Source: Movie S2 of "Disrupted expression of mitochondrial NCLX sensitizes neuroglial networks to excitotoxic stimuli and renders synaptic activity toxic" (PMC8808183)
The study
The authors use virally delivered shRNA to lower NCLX, which exports calcium from mitochondria, in primary mouse hippocampal cultures, and examine mitochondrial function and cell survival under different kinds of stimulation.

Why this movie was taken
It shows shNCLX-infected neurons; a companion movie shows control-shRNA neurons. Cells are loaded with rhodamine 123 in quenching mode: the dye is concentrated and self-quenched in mitochondria, and if the mitochondrial membrane potential falls it is released and fluorescence in the cytosol and nucleus rises. Gabazine (5 µM), a GABA-A receptor blocker, is applied to trigger action potential bursting; the uncoupler FCCP (5 µM) is added at the end to give the maximum signal. Printed labels mark the phases. Single panel, widefield, false colour (apparently dark blue low, through green and yellow, to white high; no colour key). Printed clock, apparently min:s, 00:00 (Baseline) to 23:22 (FCCP); about 3.3 s per frame. Scale bar 20 µm.

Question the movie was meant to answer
Does rhodamine 123 fluorescence change during gabazine treatment in these neurons, and if so when, in which cells, and how does it compare with the FCCP signal?

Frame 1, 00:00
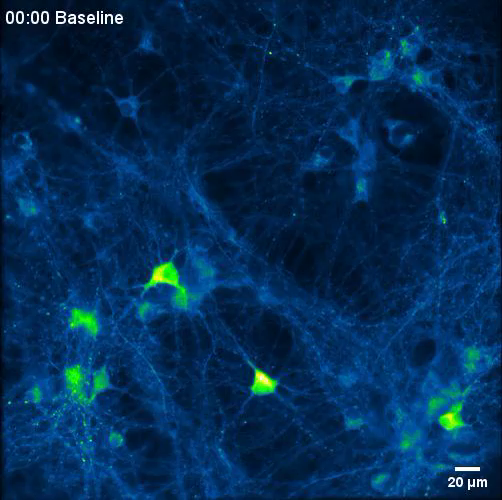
These hippocampal neurons live in a dense network, with somata joined by a mesh of dendrites and axons, probably lying over and among glia. Their mitochondria pump protons outward to hold a strongly negative matrix potential, which powers ATP synthesis and draws in calcium through the uniporter when the cell fires. NCLX normally sends that calcium back out in exchange for sodium. With NCLX knocked down, each burst could leave calcium behind in the matrix, and enough of it might collapse the potential, for instance by opening the permeability transition pore. Gabazine will remove GABA-A inhibition and let excitatory synapses drive bursting, to test whether that happens.

At baseline, most cells appear to hold their rhodamine 123 quenched inside polarised mitochondria: most somata and neurites are dim, and several somata show a dark nucleus inside a brighter perinuclear rim. A minority, including a few isolated or clustered neurons, are already several steps brighter throughout the soma. These may have partly depolarised mitochondria, but heavier dye loading, thicker cell bodies or fluorescence from an infection marker could do the same. A single frame cannot separate these, so each cell's later change, scaled to its FCCP maximum, matters more than its starting brightness.

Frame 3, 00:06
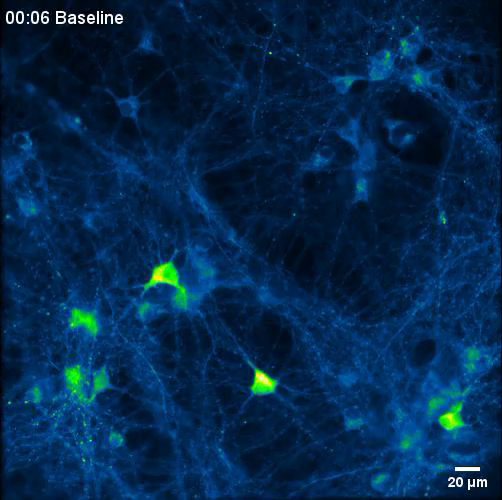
The neurons show no loss of mitochondrial potential over these six seconds of baseline. No soma, nucleus or neurite shows a rhodamine 123 rise, and the dim cells stay dim, so respiratory proton pumping is probably keeping pace with proton re-entry and resting ion leak. The whole field in fact fades by about a tenth, dim somata and the mesh more than the bright neurons. A fall this uniform, with sharpness unchanged, is more likely bleaching or dye and illumination settling than every cell repolarising together.

The brighter neurons nearly hold their level, as do the bright puncta along neurites near the clustered cells. None is losing potential quickly enough to show here, although a slow decline would be missed in so short a window. Their steadiness fits a stable difference in dye load, cell thickness or resting potential, and does not yet favour one of these. NCLX knockdown alone therefore causes no visible abrupt collapse in this interval, before gabazine adds its calcium load.

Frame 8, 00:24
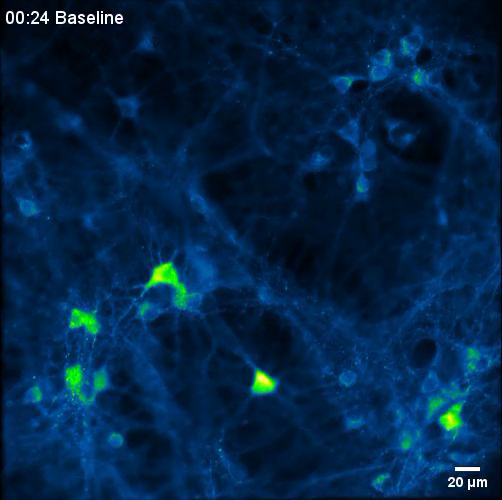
The neurons still appear to hold their mitochondrial potential. The bright somata keep nearly the same rhodamine 123 level and no dim soma brightens, so nothing suggests dye escaping into cytosol and nucleus. The neurites and their puncta fade abruptly between 00:10 and 00:14, across the whole culture at once, while several somata sharpen. That is a focus shift up to the cell bodies, not neurites repolarising or losing dye, and it means neurite signal cannot be compared across it.

At this level, more of the dim neurons show a darker nucleus within a brighter perinuclear rim, as expected if much of the dye remains in mitochondria packed around it. Some brighter clustered cells look granular, so part of their dye is probably still held in organelles. This weakens the idea that they have fully depolarised, though partial depolarisation or heavier loading remains possible. The brightest isolated neuron stays more uniform and unresolved.

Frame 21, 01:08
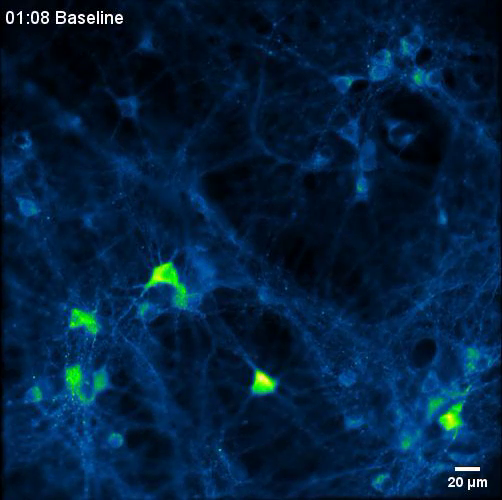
The neurons hold their mitochondrial potential through these further 44 seconds. No soma or nucleus gains rhodamine 123 signal, the dim cells keep their darker nuclei, and the brightest neurons stay near their starting level. The only trend is downward: the mesh and the dimmest somata go on fading slightly, by about a tenth across the field, in the direction opposite to dye release. An appreciable slow leak of dye from mitochondria is therefore unlikely so far, though a small one could hide beneath this fade. The bright minority look like cells in a stable state rather than cells caught mid-collapse.

No network-wide fluctuation appears either. Any spontaneous firing, still under GABA-A inhibition here, is therefore not loading mitochondria with enough calcium to depolarise them visibly, even with NCLX knocked down. Small or brief dips could still escape this dye.

Neurites and puncta become gradually crisper across the culture, including a process on the bright neuron in the dense cluster, while a nearby rounded soma softens. This is probably focus drifting back toward the neurites, not local depolarisation.

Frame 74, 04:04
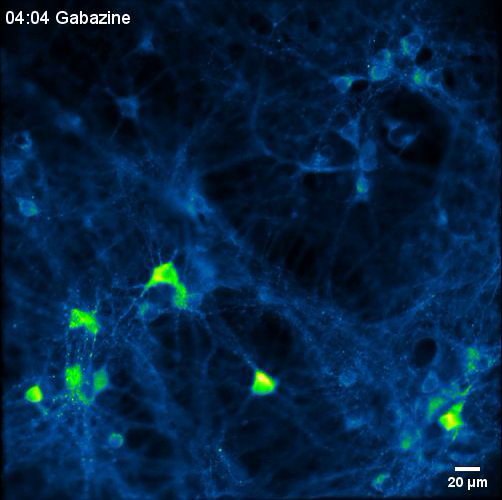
One small neuron beside the granular bright pair is losing mitochondrial potential, the first clear depolarisation of the movie, and it starts before gabazine. At 01:08 its soma was dim with a brighter side; it creeps up from about 01:25 and is already roughly a tenth brighter at 01:58, the last baseline frame. Under gabazine the rise steepens in steps, with a jump at about 02:45–03:05, until rhodamine 123 fills the soma by 04:04, nearly doubling its signal. Its neighbours change far less, so a focus change is unlikely. Such a climb suggests dye gradually escaping as respiration fails to keep up, rather than abrupt collapse of every mitochondrion at once.

Gabazine cannot have started this failure, but disinhibited bursting could have hastened it by loading calcium into mitochondria that cannot export it. This neuron was probably already vulnerable, through stronger knockdown, heavier synaptic drive or poorer health. Another neuron, at the edge of the upper cluster, brightens around its nucleus from about 01:20 and fades again before gabazine, perhaps a brief, reversible loss of potential or a shift of its mitochondria.

The granular neuron above the beaded neurites gains slightly; most other somata hold. A process among the dim neurons and a patch near the central fibre bundle also brighten from about 02:40. These changes are local, so movement or a local release fits better than a culture-wide focus shift.

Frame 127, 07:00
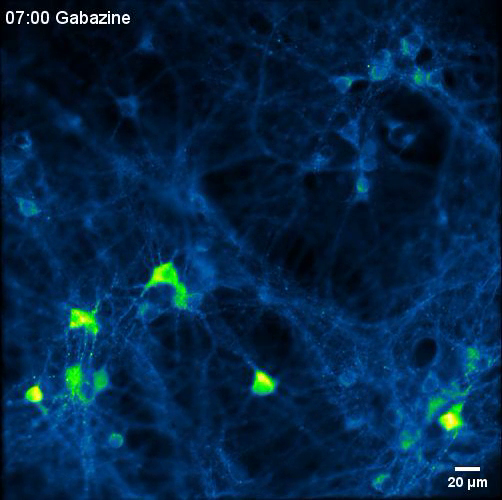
Several of the brighter neurons are probably losing mitochondrial potential, while most of the network holds. The small compact neuron that failed first keeps climbing until about 06:30. The granular neuron above the beaded neurites brightens clearly from about 05:30, and the brightest soma in the dense cluster climbs over the last two minutes. The lower soma of the arched pair gains slightly, but its upper partner does not, and the isolated bright neuron fades a little, so this is not a culture-wide change in dye or illumination. Sharper focus may contribute, because beaded processes beside two of the brightening somata also become crisper.

Most dim somata keep dark nuclei and show no clear rhodamine 123 release. Several minutes of gabazine are thus not collapsing mitochondria broadly. The slow, scattered rises would fit calcium accumulating at cell-specific rates, but no calcium is measured here. The upper-cluster edge neuron again swells around its nucleus from about 06:20 and partly subsides by 07:00, which suggests an unstable potential in that cell.

The process among the dim neurons fades nearly to its starting level, whereas the patch near the central bundle swings up and down and stays somewhat brighter. Neither looks like a steady collapse.

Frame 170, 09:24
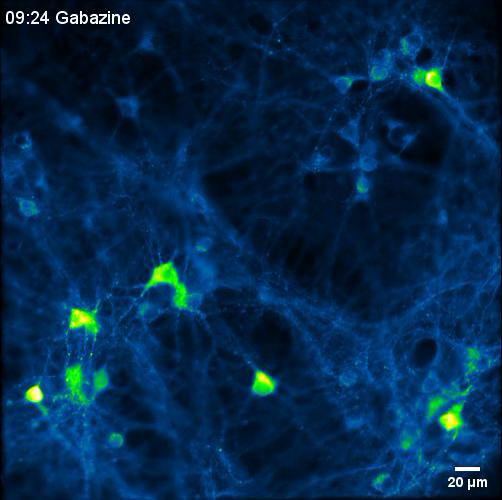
One neuron at the edge of the upper cluster now loses mitochondrial potential massively, the clearest collapse so far and at least five minutes into gabazine. At 07:00 it was dim around a dark nucleus. By 07:48 its perinuclear cytoplasm and thick process have brightened while the nucleus lags; by 08:38 rhodamine 123 fills the nucleus too, and the signal then levels off, with a slight drop by 09:24. Dye entering the mitochondria-free nucleus marks true release, not focus.

This cell had already swelled and subsided twice, so its mitochondria seem to have recovered from smaller challenges before failing. The long delay followed by a collapse of 60–90 seconds suggests a threshold, such as matrix calcium opening the permeability transition pore, though respiratory failure or sustained plasma-membrane depolarisation could contribute. In cortical neurons under toxic glutamate, abrupt depolarisation likewise comes after a delay that varies between cells, together with calcium deregulation (PMC9313431). The adjoining soma also brightens, but widefield glare from this cell may explain part of it.

Other somata in the cluster stay dim, so vulnerability remains cell-specific even among close neighbours. The compact bright neuron, the granular one and the lower soma of the arched pair gain a little. A small soma near the central bundle and the neuron below the upper cluster just begin to show more signal, too briefly to judge.

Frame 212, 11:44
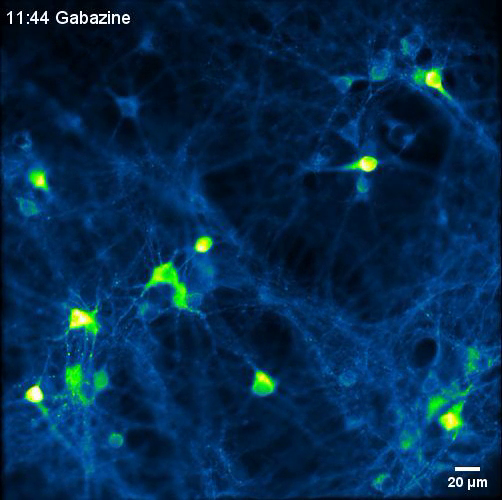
Three more neurons, widely separated in the network, now lose mitochondrial potential within about two minutes of one another, some eight minutes into gabazine. The small soma at the far edge goes first, brightening steeply from about 09:48 and nearing its plateau by about 11:10. The neuron in the group below the upper cluster and the soma near the central bundle follow, rising steeply from about 10:34. The bundle soma's faint signal at 09:24 now looks like the prelude to this collapse.

Rhodamine 123 fills the formerly dark nucleus of the neuron below the upper cluster and extends into its process, marking cell-wide release. Their separation and staggered onsets argue against damage spreading cell to cell; shared bursting probably pushes each neuron toward its own threshold, consistent with calcium trapped without NCLX, though none is measured.

The three stay high so far, but the upper-cluster edge neuron that collapsed earlier does not hold steady: its soma loses about a third of its gain by 10:35 and regains it by 11:44, while adjoining somata stay level. Its mitochondria may briefly recapture dye, so collapse need not be final. More slowly, the lower soma of the arched pair brightens and the soma beside the brightest neuron in the dense cluster starts upward. Most dim neighbours still hold.

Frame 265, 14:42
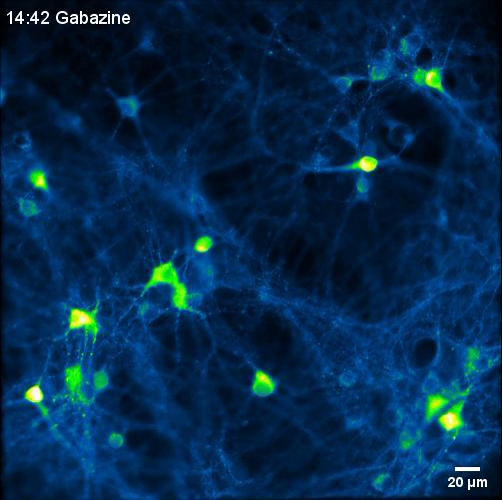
The soma beside the brightest neuron in the dense cluster now depolarises steadily, gaining rhodamine 123 throughout these three minutes, while the brightest neuron itself fluctuates. At the edge of the field, a soma only partly in view rises from near darkness between about 11:50 and 12:40 and then levels off, so recruitment continues without a long pause.

Neurons that collapsed earlier mostly stay high but do not stay constant. The neuron below the upper cluster loses over a third of its gained signal by about 13:14 and regains it by 14:12. Its outline stays sharp, the neuron directly beneath it does not change, and its total soma signal falls too, so focus is unlikely. The soma near the central bundle fades by about a quarter of its gain from 12:44 and partly returns by 14:42, while the upper arched soma nearby stays flat. These slow, separately timed swings could be mitochondria partly rebuilding potential, recapturing dye and losing it again; cell swelling or dye crossing the plasma membrane could also contribute. They take a minute or more, too slow to follow single action potentials.

The isolated star-shaped neuron, dim until now, brightens on one side of its soma from about 13:50, probably early release. The lower soma of the arched pair continues its slow gain. Most other dim somata hold their potential.

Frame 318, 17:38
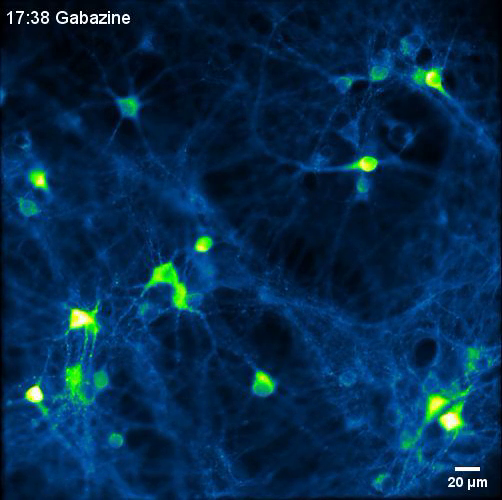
The isolated star-shaped neuron now very probably loses mitochondrial potential, but slowly and partially. The one-sided brightening of its soma at 14:42 spreads across most of the cell body by about 16:08, then levels off, staying well below the neurons that collapsed earlier. Crisper processes here and elsewhere mean focus contributes, but unchanged dim somata make focus alone unlikely. This graded course suggests that respiration is partly offsetting the load, or that only some mitochondria have failed, rather than one cell-wide permeability transition.

In the dense cluster, the soma beside the brightest neuron finishes its climb by about 15:20 and then holds a plateau, while the brightest neuron reaches the top of the display scale. Their steep gains before the plateau strengthen the case for progressive depolarisation in both. The middle soma of the upper cluster and the soma beside the collapsed far-edge neuron creep upward slightly.

The neurons that collapsed earlier remain high but keep fluctuating, each on its own schedule, as if their mitochondria hover between failure and partial recovery. Most dim neurons still hold, including several with dark nuclei, so continuing gabazine keeps recruiting individual cells rather than the whole network.

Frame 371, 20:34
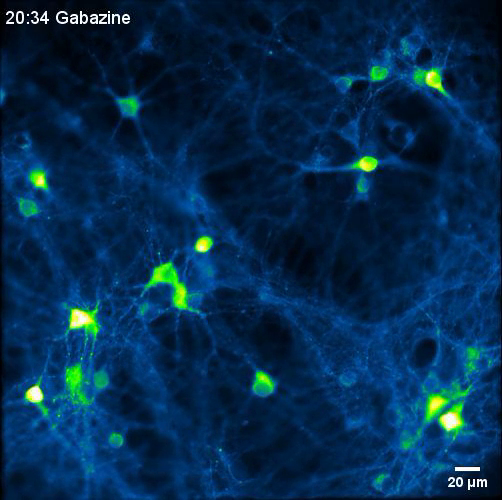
The network has settled into a mixed state: neurons whose mitochondria have failed stay largely depolarised, most others hold their potential, and recruitment continues slowly at the margins. One soma in the middle of the upper cluster brightens gradually, from a partly filled cell body at 17:38 to a more evenly bright one by 20:34, while its dim neighbours stay level. It is probably losing part of its potential, and the slow course resembles the star-shaped neuron's, not the abrupt collapse nearby. The soma beside the collapsed far-edge neuron also fills in its darker centre slightly, and the lower soma of the arched pair gains a little more, while the isolated bright neuron goes on fading.

The star-shaped neuron dips at about 19:20 and returns to its intermediate level, suggesting an unsteady balance between respiration and load. The soma near the central bundle dips around 19:08 and returns brighter, while the upper arched soma close by stays flat. As the change is confined to this cell, fluctuating dye release and recapture fits better than focus. Dark nuclei persist in several dim cells after many minutes of gabazine; FCCP must show whether they still hold releasable dye.

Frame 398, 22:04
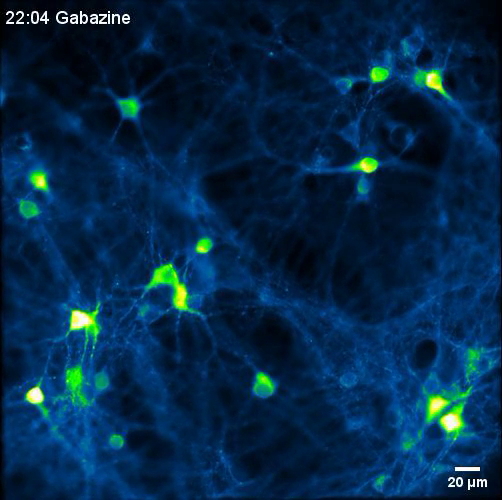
Near the end of gabazine, the middle soma of the upper cluster speeds up its loss of mitochondrial potential. It had crept upward for minutes; from about 20:50 it brightens steadily until rhodamine 123 fills its cell body and darker centre, about a quarter brighter than at 20:34. Its dim neighbours do not follow, so this is release in one cell and shows that a slow decline can steepen late. The star-shaped neuron also steps up at about 21:00–21:30, leaving its earlier plateau. The soma beside the brightest neuron in the dense cluster and the lower soma of the arched pair gain too, as if respiration in each were losing ground to the load.

The soma near the central bundle dims at about 20:45–21:15 and stays lower, while the upper arched soma nearby holds and the lower one brightens. Its earlier dips reversed, so another partial recapture of dye is plausible; freed dye leaking from the cell is another possibility. A fall in this signal alone cannot establish repolarisation, and the soma remains well above its starting level.

From 22:02 the whole field dims slightly and shifts, so the last two frames slightly understate every cell. Dim neurons with dark nuclei still hold, so some 20 minutes of gabazine have depolarised only a minority.

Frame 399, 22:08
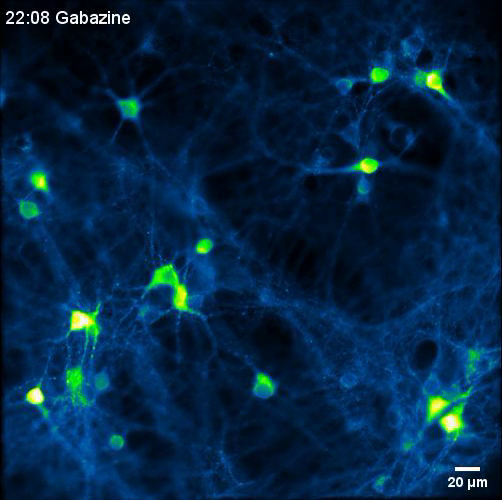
The neurons do not visibly change their mitochondrial state in these four seconds. The already depolarised somata keep most of their released rhodamine 123, and dim neurons, including those with dark nuclei in the upper cluster, show no release.

Signal falls by about a tenth across bright somata, dim somata, fine processes and the surrounding mesh together, and the culture shifts by about half a micrometre, continuing a drift that began at 22:02. Mitochondria in so many separate cells would be unlikely to repolarise in step, so a disturbance of the bath or focus is the better reading. The control-shRNA culture shows a similar brief dip just before its FCCP response, which supports handling as the cause.

This frame therefore slightly understates every cell, and the frames just before 22:02 make a better end-of-gabazine reference: a depolarised minority beside a majority with no visible dye release. Neither can show how complete any cell's depolarisation is. If FCCP now raises the dim cells strongly and the bright ones little, that would support polarised mitochondria in the former and nearly full loss of potential in the latter, provided the bright signal is not saturated.

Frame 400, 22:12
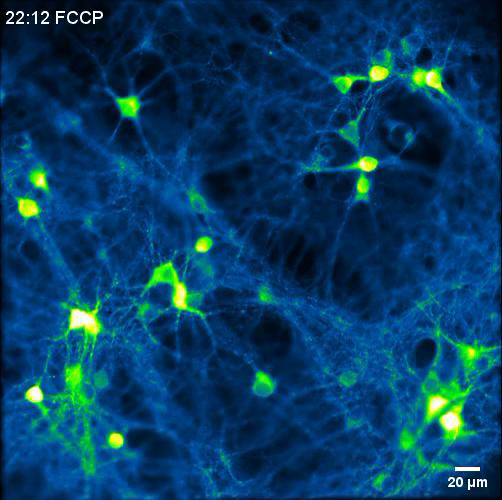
FCCP is now carrying protons straight across the inner mitochondrial membrane, bypassing ATP synthase, so many polarised mitochondria lose their potential and release rhodamine 123 within about four seconds. The left and lower somata of the upper cluster, the dim neuron directly beneath the collapsed one and the small round neuron below the beaded neurites jump strongly, about doubling. Neurites and the surrounding mesh brighten too, and the focus and position disturbed just before return. The increase is too uneven to be illumination alone, and it confirms that many dim cells had held releasable dye through gabazine.

The neuron collapsed below the upper cluster gains only slightly, part of it recovery from the dip at 22:08, whereas the star-shaped one rises clearly. This fits a larger prior loss in the former, but both may still be climbing. The middle upper-cluster soma and the one beside the far-edge neuron also rise clearly, so both had kept substantial potential. The brightest somata approach the top of the scale, so their remaining reserve cannot be judged.

A few cells with dark nuclei and a pale round soma respond little so far; this may not yet be the maximum.

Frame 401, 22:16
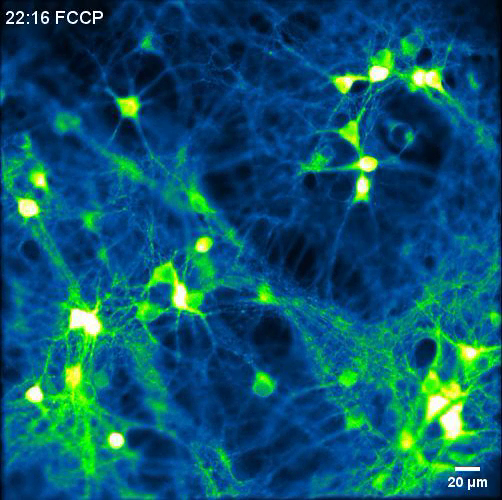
FCCP is still collapsing mitochondrial potential, and the second wave of release reaches many more neurons and their neurites. In the dense cluster, the two dimmer somata beside the brightest pair rise sharply, as does the neuron at the cluster's lower edge, while the surrounding mesh of processes brightens broadly. Formerly faint somata across the culture now stand out too, so they had also kept rhodamine 123 in polarised mitochondria. The lag probably reflects uneven FCCP arrival plus different dye loads.

The neuron that collapsed below the upper cluster now brightens clearly and its centre nears the top of the scale, so it had not lost all its potential during gabazine. The cell beneath it climbs further still. The soma adjoining the collapsed upper-cluster edge neuron also rises clearly, so its brightening during gabazine was partial loss or glare. The star-shaped neuron gains again, confirming substantial reserve. Saturation has widened in the brightest somata, hiding their maxima.

The ring-shaped cell stays dim overall, but the bright patch on its side has about doubled since 22:08, so it too held some releasable dye. The pale round soma responds little. Because most others are still rising, 22:12 was not the maximum.

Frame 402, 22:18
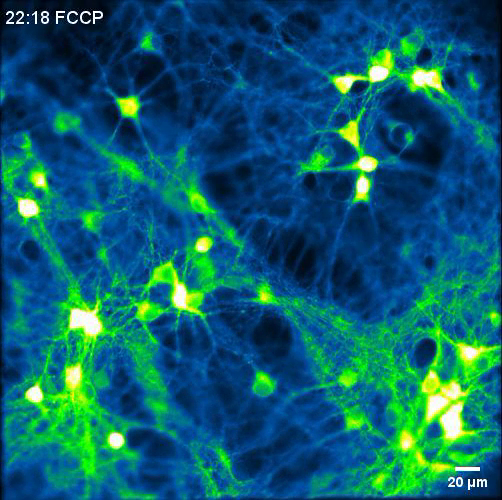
FCCP has now nearly finished releasing dye in the fastest neurons, while the dense cluster is still depolarising. In that cluster, the two dimmer somata beside the brightest pair climb again: one nears the top of the scale, and in the other rhodamine 123 rises in the previously dimmer centre, though a faint rim remains. The neuron at the cluster's lower edge, the two small somata in the nearby mesh and the neuron below the beaded neurites also gain or reach the top of the scale. All had therefore kept releasable dye, and probably much of their potential, through gabazine.

Most of the upper cluster changes little, although its left soma saturates further and a soma behind its middle one still gains. Early and late responders are scattered, so dye load and diffusion out of mitochondria probably contribute to the delay along with FCCP arrival. The star-shaped neuron gains less than before. The neuron collapsed below the upper cluster reaches the top of the scale, so any further release there is hidden; its earlier loss was large but incomplete. The ring-shaped cell and its side patch no longer change.

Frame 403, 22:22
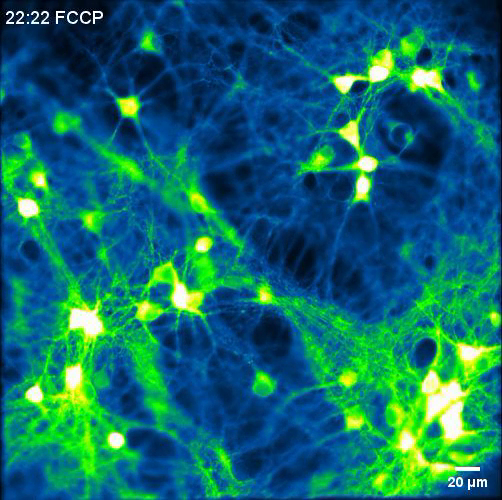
FCCP is still releasing rhodamine 123, most strongly in the dense cluster and its surrounding processes, though slower neurons elsewhere have not reached plateau either. The two dimmer somata beside the brightest pair now nearly reach or saturate the scale, and the rim seen at 22:18 in one has almost merged with its centre, as expected when dye equilibrates through cytosol and nucleus. The neuron at the cluster's lower edge also saturates, the two small somata in the nearby mesh climb again, and a faint oval soma between them and the cluster brightens unevenly, so it too had kept releasable dye through gabazine. The soma beside the arched pair, the triangular neuron under the upper cluster and a soma behind the cluster's middle one also gain clearly.

The largest late gains are concentrated in the dense cluster, so local FCCP delivery probably contributes to the lag; the thick membrane mesh may slow this lipophilic drug. Late gains elsewhere mean that dye load and slow exit from mitochondria matter as well.

The star-shaped neuron creeps up, the ring-shaped cell stays unchanged, and the neuron that collapsed below the upper cluster is now saturated. Saturation prevents reading true maxima across much of the dense cluster.

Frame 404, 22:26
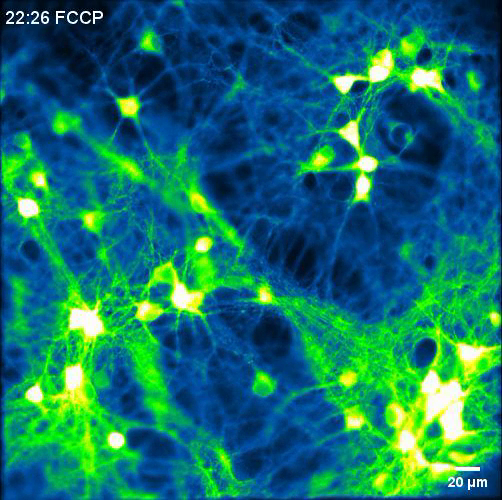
FCCP is still drawing rhodamine 123 out of mitochondria in and around the dense cluster, but the gains are shrinking, so most releasable dye is probably already out. The upper of the two dimmer somata now saturates, and the squarish small soma in the nearby mesh approaches the top of the scale. The oval soma is brightest along its side facing the cluster, while its other side stays dimmer. That may be mitochondria-rich cytoplasm filling ahead of the nucleus, although an overlapping cell could look the same.

Elsewhere the plateau is not quite complete: a soma beside the arched pair and the middle of the upper cluster also brighten slightly. Scattered late gains suggest that dye load and slow exit from mitochondria contribute to the lag, not local FCCP delivery alone.

The star-shaped neuron gains only slightly and the ring-shaped cell stays unchanged, so a general rise in illumination is unlikely. The neuron that collapsed below the upper cluster is at the top of the scale and can show no further change.

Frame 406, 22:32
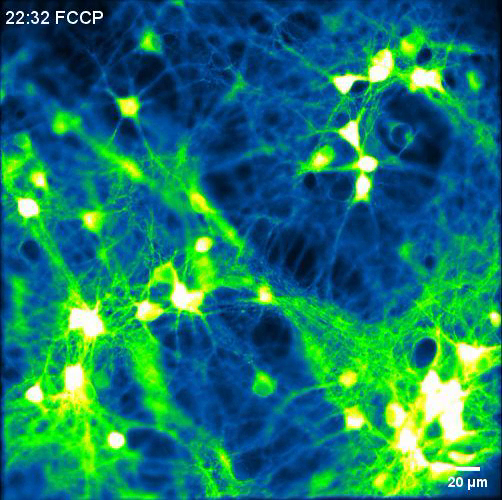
FCCP has left only a tail of slow responders: most neurons now sit on or close to their plateau, while a few in and near the dense cluster go on releasing rhodamine 123. The oval soma keeps gaining, nearing the top of the scale along its cluster-facing side, and its dimmer, rounded part brightens behind it inside a thin brighter rim. That pattern favours an eccentric nucleus filling with dye from the surrounding cytoplasm over a second, overlapping cell. The squarish soma nearby saturates further.

The soma beside the arched pair also climbs, and the small soma at the edge of the culture above the dense cluster gains a little. Late release in separate places again suggests that slow dye exit, relief of self-quenching or dye load adds to any delay in FCCP delivery.

The star-shaped neuron and the ring-shaped cell stay level, so they appear to have little releasable dye left, but that alone does not show how much potential each had lost before FCCP. The neuron that collapsed below the upper cluster is saturated, so its level says nothing about remaining dye.

